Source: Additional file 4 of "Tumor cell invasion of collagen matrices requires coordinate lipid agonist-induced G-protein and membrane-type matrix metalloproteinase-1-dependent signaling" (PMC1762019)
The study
The authors grow human tumour cell lines on flat collagen-coated surfaces or with three-dimensional collagen gels, add the signalling lipids lysophosphatidic acid (LPA) or sphingosine 1-phosphate, and test which receptors, GTPases and matrix metalloproteinases (MMPs) matter for cell movement.

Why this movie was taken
It is one of the flat-surface (2D) recordings, made to compare with cells embedded in collagen gel. HT1080 fibrosarcoma cells stably expressing nuclear-localised GFP (green, marks nuclei for tracking) sit on plastic coated with 50 µg/ml type I collagen, with 1 µM LPA and 5 µM GM6001, a broad synthetic MMP inhibitor. The matching movie without GM6001 is Additional file 3. Single panel; the grey image appears to be transmitted light. Many cells show no green nucleus; the paper mentions mixing in unlabelled cells only for the 3D cultures. 96 frames over 24 h, about 15 min apart. No clock or scale bar is printed.

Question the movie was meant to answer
How do HT1080 cells on a flat collagen-coated surface with LPA behave over 24 h when MMPs are inhibited?

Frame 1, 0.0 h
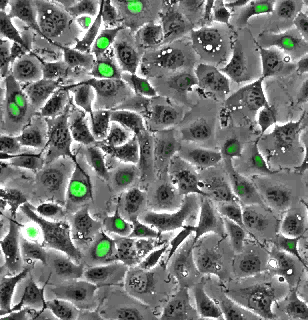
HT1080 fibrosarcoma cells crawl by pushing out actin-driven lamellae, gripping collagen through integrins such as α2β1, and pulling the rear free with myosin contraction. LPA acts on G protein-coupled receptors; in other cells, Gi signalling promotes Rac-driven protrusion, while G12/13 drives Rho-dependent contraction and tail release. HT1080 cells are also known to carry membrane-bound MT1-MMP, which cleaves collagen and which GM6001 blocks. On a thin collagen coat, no fibre mesh bars the way, so the test is whether MMP activity is needed for crawling itself or only for clearing a path through matrix.

At the start the cells are well attached and nearly confluent, with few gaps and some thin margins overlapping neighbours. Many are spread, with broad, flat lamellae; others are spindle-shaped with long, thin processes that may be trailing tails, although one frame cannot show direction. This mix suggests that adhesion and polarity are intact under the inhibitor. One labelled cell is rounded and phase-bright, either entering division or weakly attached. Another holds two GFP nuclei side by side, so it is binucleate or a recently divided pair. Nuclear GFP varies widely and is undetectable in most cells, so tracking will follow a minority, and crowding could itself limit their movement.

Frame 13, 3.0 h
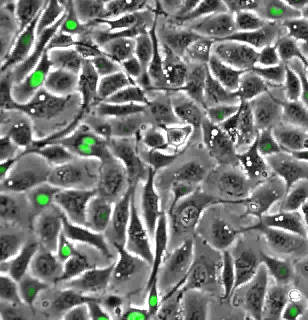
The HT1080 cells crawl vigorously despite GM6001, exchanging neighbours and remodelling their shapes across the layer. Labelled nuclei shift by roughly 0.8 of a nuclear diameter every 15 min and several end a few cell widths away, some in different directions; one small bright nucleus reverses course before heading away. Such turning suggests that individual cells keep re-forming lamellae and releasing their rears. Around 2 h, unlabelled cells stretch into parallel spindles, probably as they squeeze and pull past one another. On this thin coat, crawling evidently does not require GM6001-sensitive MMP activity, although LPA's contribution needs a control without it.

The rounded labelled cell was mitotic, not weakly attached: by 0.5 h it had produced two GFP nuclei, which then moved apart as the daughters spread. A second labelled cell, still spread at 0 h, probably divides too: two small, dim nuclei lie in its place at 0.8 h and are equally bright by 1.3 h, as expected if GFP is re-imported into new nuclei. Unlabelled cells also round up transiently, so proliferation continues. The paired nuclei elsewhere travel together throughout, favouring a binucleate cell. Crowding has not frozen the layer.

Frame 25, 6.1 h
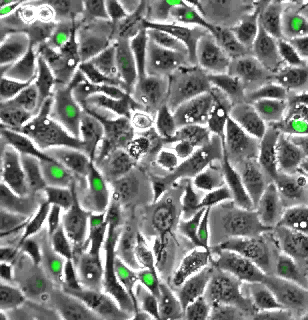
The HT1080 cells keep both crawling and dividing, and one labelled division links the two. The cell with paired nuclei rounds up by 4.0 h, its GFP patchy, and by 4.5 h forms two daughters with faint signal, each with one visible nucleus. Their nuclei brighten from 4.8 h and match the parent's brightness by 5.1 h, probably as GFP that dispersed at nuclear envelope breakdown is re-imported. The daughters' nuclei then lie about five nuclear diameters apart by 5.6 h, so spreading and motility recover quickly under GM6001. The parent was therefore binucleate or had a lobed nucleus; if binucleate, its chromosomes probably shared one spindle.

Unlabelled rounded cells also split into pairs by 6.1 h. Nearby, one cell that had been rounded and granular for about two hours balloons at 4.8-5.1 h, then shrinks into a dark, granular body by 5.3 h, probably dying.

Other labelled cells move intermittently: one advances until about 4 h, then largely stalls. Local crowding or weaker polarity could explain this, so the pause need not reflect MMP inhibition.

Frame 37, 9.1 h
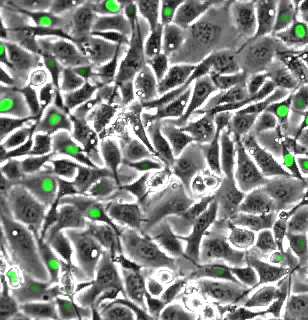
The HT1080 cells keep making persistent excursions under GM6001. One labelled cell surges about a cell length between 6.6 and 7.1 h, its nucleus narrowing beforehand, then advances more slowly on a similar course. At 9.1 h a long process trails behind it, showing that here the thin tail marks the rear; probably the front advances faster than integrin adhesions let go, until Rho-driven contraction retracts it. A very broad, flat unlabelled cell shifts far less, perhaps because protrusion around its whole edge leaves no dominant front.

Division comes in a burst. At least six cells are round and phase-bright at 6.8-7.1 h, several are two-cell figures by 7.3 h, and most of those sites are flat again by 8.1 h. A labelled cell is among them: it rounds up by 6.6 h, has become two rounded cells with GFP in each by 7.1 h, and its daughters spread with bright nuclei by about 8.1-8.3 h.

The dying cell's dark granular body persists to about 8.6 h; bright granular fragments lie there from 8.8 h, probably its breakdown products.

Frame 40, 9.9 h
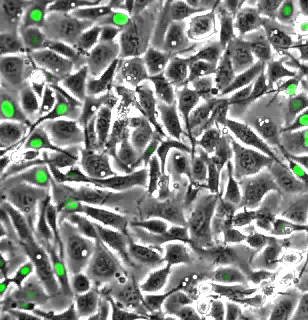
Division and crawling are both brisk under GM6001, and cells switch between them within about half an hour. One round unlabelled cell becomes two by 9.3 h; the pair flattens by 9.6 h and is spread at 9.9 h. A rounded labelled cell separates its GFP into two nuclei by 9.3 h; they are still stacked at 9.6 h, and about 15 min later they lie roughly a cell width apart, at least one in a spindle-shaped daughter. Such rapid re-spreading implies that integrin grip and actin protrusion recover without GM6001-sensitive MMPs.

The broad, flat cell that had barely moved pulls in its margins after 9.3 h and is compact and phase-bright by 9.9 h, probably beginning mitotic rounding, in which adhesions shrink and cortical myosin contracts. A rear contraction without division is still possible.

Two neighbouring labelled cells slide apart in roughly opposite directions, one travelling over a cell width with its tapered tail behind. This supports tails as rears, and argues against a shared directional cue such as an LPA gradient.

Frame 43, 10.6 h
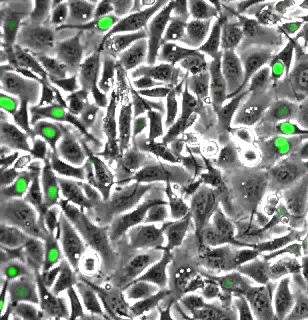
The HT1080 layer keeps cycling between grip, release and re-spreading under GM6001. The compact cell left uncertain at 9.9 h becomes a two-lobed, phase-bright figure by 10.1 h and its site is flat again by 10.4 h, which favours division over simple rear contraction. Another unlabelled cell rounds up by 10.4 h; at 10.6 h it is still round, with a dark central bar that is probably its metaphase plate. A third rounded cell is replaced by two round cells over the last 15 min.

Two neighbouring labelled cells advance together; the upper surges nearly a nucleus length or more after 10.4 h with a tapered tail behind. A labelled cell elsewhere instead moves slowly toward its own thin process, so a process alone does not always mark the rear.

Around the persistent granular debris, polygonal cells lengthen into close-packed parallel spindles. Mutual confinement could align them, without any chemical cue or collagen cleavage.

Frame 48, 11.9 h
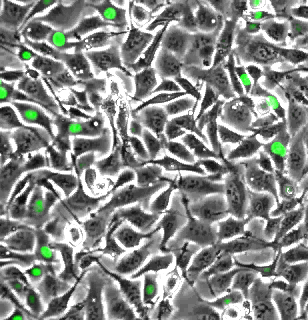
Division again passes straight into re-spreading under GM6001. The round cell with the dark bar splits by 10.9 h, confirming the bar as a metaphase plate, and by 11.1 h both daughters have lost their round, bright outline and are angular, though still small. A nearby spindle-shaped cell shows the whole sequence: it pulls in by 10.9 h, is round at 11.1 h and becomes two cells by 11.4 h; one daughter is flattening by 11.9 h while its sister stays rounder. A third cell rounds up by 11.6 h. Elsewhere a round pair becomes three round cells by 11.1 h, perhaps through a further division or a neighbour rounding up.

Two neighbouring labelled cells draw close at 11.1 h, then separate in opposite directions, possibly by contact repulsion. Another labelled cell travels several nucleus lengths toward its earlier long process, so such a process can lead, whereas a cell with a two-lobed or paired nucleus barely shifts.

Near the debris, several spindles give way to polygonal cells, so their alignment was temporary, as crowding would predict.

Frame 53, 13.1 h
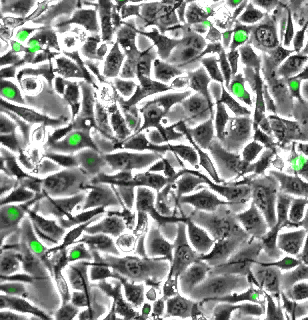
The HT1080 cells still steer individually under GM6001, and contact does not always part them. Three labelled cells approach one another, two covering several nucleus lengths from different sides, and lie close together at 13.1 h. Elsewhere one labelled cell slips past another at 12.4 h, moves away until about 12.9 h, then slows. Contact repulsion may therefore be weak or brief, and crowding or chance could explain both outcomes.

Division remains rapid: one unlabelled cell rounds up by 12.6 h, is still round at 12.9 h and is two-lobed at 13.1 h, probably in cytokinesis. The labelled cell whose nucleus had been two-lobed shows patchy GFP at 12.9 h, but one large nuclear mass is back at 13.1 h, crossed only by a bright line; halo from a round unlabelled neighbour probably hid the signal, and mitosis is unlikely.

Nearby, a broad, thin lamella spreads after 12.4 h and persists while the cell body at its edge rounds by 13.1 h. That cell may be entering mitosis before its front retracts, or rounding beside a spread neighbour.

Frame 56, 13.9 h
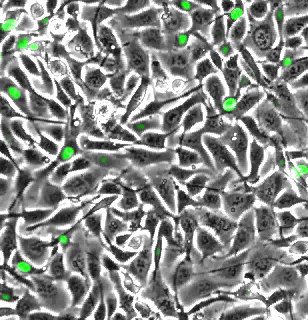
The HT1080 cells rebuild their shapes quickly as adhesions are lost and re-formed under GM6001. The broad lamella beside the round cell breaks down by 13.4 h and narrow cells occupy its site by 13.6 h, becoming close-packed spindles at 13.9 h. The round cell flattens over the same steps; whether it divided is unclear. Next to it, an unlabelled cell draws out a long, thin process whose tip stays near the same labelled neighbour, probably because adhesions hold the tip while the cell body pulls away.

The two-lobed figure has completed division: one daughter flattens by 13.4 h, the other by 13.6 h. A new round pair appears among spread cells and persists at 13.9 h. The labelled cell that showed patchy GFP keeps one large nucleus at 13.4-13.6 h; the gap across it at 13.9 h follows the bright edge of an overlying process, so it has not divided. Another labelled cell turns compact and phase-bright, possibly entering mitosis.

Two small labelled nuclei separate steadily, from just over one to nearly four nucleus lengths apart, whereas two of the three clustered labelled cells remain together, so contact outcomes still vary.

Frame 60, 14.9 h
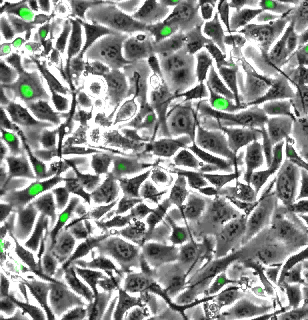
The HT1080 cells keep releasing and re-forming adhesions under GM6001. One strongly labelled cell travels several nucleus lengths on a steady course, with a broad lamella ahead and a narrower rear by 14.4-14.7 h. That fits Rac-type protrusion coupled to rear contraction, though neither is measured here. A smaller labelled cell beside the long, thin process drifts one way until 14.4 h, then turns back and becomes spindle-shaped. The process shortens and its tip has come away from that neighbour by 14.9 h, probably because its adhesions failed under tension.

In the earlier cluster a labelled cell, rounded at 14.1 h, probably divides: by 14.4 h three small, dim nuclei sit in rounded cells where two labelled nuclei had been, and they begin to brighten at 14.9 h.

A spread labelled cell with a compact nucleus at 14.7 h shows only faint, patchy GFP 15 min later, but its round unlabelled neighbour's bright halo now covers the site, so masking is more likely than mitotic entry.

The compact labelled cell suspected of entering mitosis at 13.9 h instead keeps one oval nucleus and flattens, so that rounding was probably transient contraction. Near the debris, a round cell persists from 14.7 h; mitosis and detachment both remain possible.

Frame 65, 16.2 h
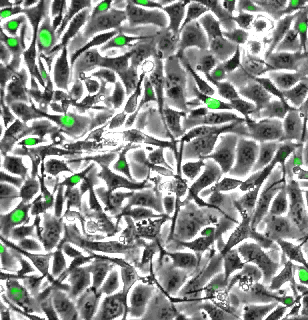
The HT1080 cells continue to run crawling and division in parallel 15-16 h into GM6001. One labelled cell moves steadily by several nucleus lengths and by 16.2 h has a thin tail on its trailing side, consistent with slow rear release. Two labelled neighbours travel in opposite directions; the smaller nucleus advances fastest between 15.2 and 15.7 h, then slows as its cell lies crosswise. Individual polarity still outweighs any common cue.

Several unlabelled cells divide. One is round by 15.2 h, stays so for about half an hour and is two round daughters at 15.9 h, still rounded at 16.2 h. Another rounds by 15.2 h and becomes two small cells by 15.9 h that have only partly re-spread. The round cells near the granular debris mostly flatten by 16.2 h, favouring mitosis over permanent detachment, though not every split is clear.

At the site where GFP looked patchy within a bright halo at 14.9 h, bright nuclear signal is back by 15.2 h and one intact nucleus is clear at 15.4 h, with no daughter pair resolved in between. Halo masking therefore explains the dimming better than division, although other labelled nuclei enter nearby and blur which cell is which afterwards. The three small nuclei of the earlier cluster are bright and similar in size by 15.2-15.4 h, as expected of cells that have recently divided.

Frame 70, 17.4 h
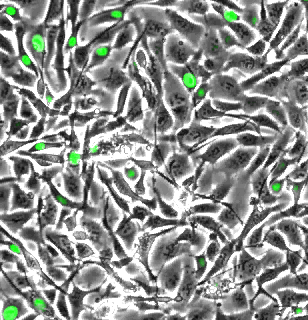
The HT1080 cells keep changing course and threading past one another under GM6001, even where the layer is tightly packed. Two labelled cells approach the strip beside the granular debris from opposite sides, one steadily and the other in a quick start followed by slower steps. The larger nucleus becomes irregular as its cell enters the narrow spindles at 17.2-17.4 h, and the smaller looks squeezed at the debris edge; probably neighbours compress both, though overlap with bright debris could distort their outlines.

A strongly labelled cell turns roughly a right angle between 16.4 and 16.9 h, then nearly stalls while a dimmer neighbour slips past, consistent with a new front replacing the old one.

The two round daughters seen at 16.2 h have flattened by 16.4 h. The long processes crossing the layer thin or disappear, suggesting tail release. Beside them, a body rounds by 16.7 h and is bright and granular by 17.2 h, possibly dying.

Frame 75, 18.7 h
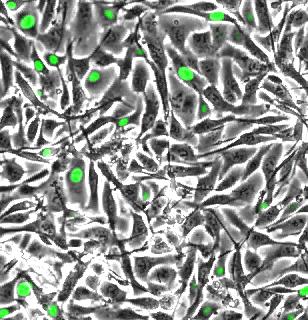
The HT1080 cells squeeze through tight gaps and recover their shape afterwards under GM6001. The labelled cell whose nucleus looked irregular among the spindles at 17.4 h pulls clear within about 15-30 min, and by 18.2 h it has a smooth, oval nucleus and a broad, flat body. The smaller labelled cell leaves the debris edge after 17.7 h, then advances steadily by several nucleus lengths with a smooth nucleus. Both results favour temporary compression over nuclear damage, though bright debris had blurred the smaller outline.

Another labelled cell moves one way until 17.9 h, turns sharply beside a neighbour and then stalls against it, still with a long, thin process, so contact can halt a cell without repelling it.

Elsewhere a labelled cell rounds up from 17.9 to 18.4 h, then is lost in a bright, granular patch at 18.7 h. Mitotic GFP dispersal, death and detachment are all possible. Another granular body has yielded no clear daughters, which strengthens the case for death.

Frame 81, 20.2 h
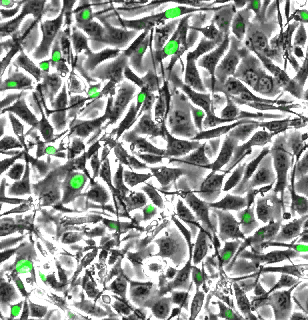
The HT1080 cells still build new fronts and change direction after 20 h in GM6001, but the crowded layer has slowed: labelled nuclei now shift by about a third of a nuclear diameter per 15 min, less than half the early pace. An unlabelled cell beside the granular bodies extends a lamella from 19.5 h that becomes a broad fan by 20.0 h; its cell body follows the fan, consistent with Rac-type protrusion dragging the rest forward. Nearby, a dim labelled spindle travels several nucleus lengths along a narrow lane between neighbours, its thin nucleus becoming fuller after 19.2 h, probably as compression eases.

A strongly labelled cell advances mainly between 19.2 and 20.0 h, then slows, while another gradually turns from its earlier course. Two labelled neighbours almost meet at 19.5-19.7 h and then part; whether they recoiled or swapped places is unclear.

Where a rounded labelled cell was lost in a bright patch at 18.7 h, a small labelled nucleus shows again from 18.9 h, which argues against death. A previously broad labelled cell pulls in its margins; its nucleus is smooth at 20.0 h but crossed by bright halo at 20.2 h, so masking or mitotic entry could explain the patchy GFP. A round, haloed unlabelled cell beside the fan could be mitotic or dying.

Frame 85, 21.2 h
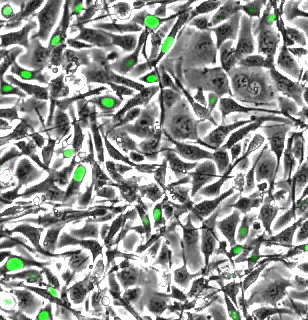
The HT1080 cells still build broad fronts late in GM6001 treatment. An unlabelled lamella opens among spindles from 20.5 h and by 21.0 h is a wide, flat sheet, while the earlier fan narrows into an elongated cell; probably Rac-type protrusion gains locally as contraction wins elsewhere. A dim labelled spindle leaves its lane and turns nearly a right angle by 21.0 h, coming to lie beside a labelled neighbour. Two other labelled cells, close together at 20.2 h, part steadily along different courses.

The round haloed cell beside the fan persists to 20.7 h, then gives way to a small granular remnant without clear daughters, favouring death or detachment over division. Labelled cells with patchy GFP at 20.2 h show single, smooth nuclei afterwards, so haloes had masked their signal and mitotic entry is unlikely. Two unlabelled nuclei stay paired within what looks like one broad, flat cell, probably binucleate.

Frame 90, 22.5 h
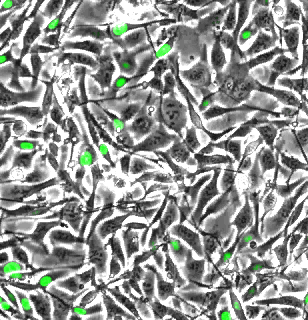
The HT1080 cells still thread between one another 22 h into GM6001. Beside the granular debris, a small labelled cell crosses a bundle of spindles between 21.5 and 22.0 h, then slows on the far side. Its nucleus shortens at 21.7 h and is oval again by 22.5 h, probably through brief squeezing, although neighbouring haloes cut across it. The larger labelled nucleus beside it seems split at 22.2 h but is single afterwards, so this was not division.

Two labelled cells elsewhere pass side by side around 22.0 h and continue in opposite directions, again arguing for individual polarity. Another advances away from a long, thin process, consistent with delayed tail release.

The broad cell with paired nuclei draws in its margins after 22.0 h. Its nuclei stay together while the body becomes angular, which strengthens the binucleate reading; myosin contraction or neighbours' crowding could drive this retraction. Its adhesions evidently remain remodelable late in treatment.

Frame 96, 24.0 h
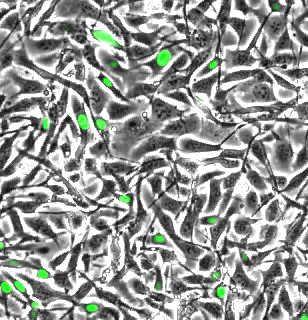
The HT1080 cells are still crawling, turning and spreading when the recording ends, 24 h into GM6001, though at about half the pace of the first hours. The two labelled neighbours at the granular debris go opposite ways: the larger advances steadily by about two nucleus lengths, while the smaller threads through the bright remnants and emerges at 23.5 h. Its GFP almost vanishes at 23.0-23.2 h and then recovers, so the halo probably masked it. Another labelled cell starts slowly, then turns toward the spindles as its nucleus swings round. An unlabelled cell has a broad, flat lamella by 24.0 h, so protrusion still competes with crowding.

One labelled cell's GFP abruptly fills a spindle-shaped area at 24.0 h, about one and a half times its previous size and dimmer, with a similar total. Leakage into the cytoplasm, through envelope rupture or mitotic breakdown, fits better than simple squeezing, but this is the last frame. A dim labelled cell retains only traces of signal within a bright area; mitotic entry, death and masking all remain possible.

On this flat collagen coat, then, crawling and division do not require GM6001-sensitive MMPs. Whether LPA drives the movement needs a control without it.

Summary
HT1080 cells crawl by extending actin-rich lamellae, gripping collagen through integrins, and contracting to release the rear. LPA receptors are known to feed Rac and Rho pathways; in a breast carcinoma line, LPA-stimulated migration needed Rac but not Rho-ROCK [PMC3819718]. None was measured here. At 0 h the cells are spread and nearly confluent. By 3 h labelled nuclei have travelled several cell widths in differing directions, and cells keep starting, stalling and turning to 24 h. Their pace falls by nearly half, from about 0.8 to 0.45 nuclear diameters per 15 min between the first and last quarters, as the layer crowds. Tails often trail and retract, though one long process led its cell around 11-12 h.

Division interrupts crawling only briefly: a cell with paired nuclei rounds up at 4.0 h and yields two daughters by 4.5 h, a burst of rounded cells divides around 7 h, and a cell with a metaphase plate at 10.6 h has two re-spreading daughters by 11.1 h. Some cells apparently die, leaving granular debris that others cross. Narrow spindles with long processes become common by 18.7-24.0 h, yet new lamellae still open at 20-24 h.

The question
With LPA and GM6001 on flat collagen, HT1080 cells stay adherent, polarised, motile and proliferative for 24 h. The movie answers this clearly: labelled nuclei disperse by 3 h, one cell travels steadily with a lamella ahead at 14.4-14.7 h, cells squeeze past neighbours at 17.4-18.2 h, and fans form around 20.0 and 21.0 h.

Tracked alongside Additional file 3, inhibition makes no detectable difference to speed: labelled nuclei move about 0.63 nuclear diameters per 15 min with GM6001 and 0.60 without, with overlapping uncertainty, and both layers slow similarly. This is one field each, so a small effect could be missed. The drug does matter in the companion gels: frames 6 h apart stay far more alike with GM6001 (Additional file 6, correlation 0.86-0.91) than without (Additional file 5, 0.50-0.58), because most embedded cells stay compact and in place. Other work fits: GM6001 abolishes collagen film degradation by HT1080 cells, which depends on MT1-MMP [PMC9355896]. So MMP activity here seems to serve passage through matrix, not crawling itself. LPA's contribution still needs an LPA-free control, and drug activity in this dish was not measured.

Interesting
First, the cell with paired nuclei divides into two daughters with one visible nucleus each (4.0-4.5 h). If it was binucleate, its chromosomes may have merged on one spindle, giving tetraploid daughters. I am confident of the division, but unsure about binucleation because a lobed nucleus fits too. Histone and membrane markers, with DNA content per daughter, would decide.

Second, cells slow, and long processes that cross neighbours become common, especially by 18.7-24.0 h. The uninhibited layer does the same, so GM6001 is not needed for it. Crowding, tails anchored by slow adhesion release, or prolonged LPA exposure remain possible. Vary seeding density and LPA separately, and image adhesions and Rho activity.

Third, contact has no fixed outcome: cells part (11.1-11.9 h), cluster (13.1 h), stall (after 17.9 h) or slip past (around 22.0 h). Contact repulsion may be weak or depend on polarity; I am moderately sure the outcomes vary, less sure why. Score isolated pair collisions with Rac and cadherin reporters, with and without LPA.

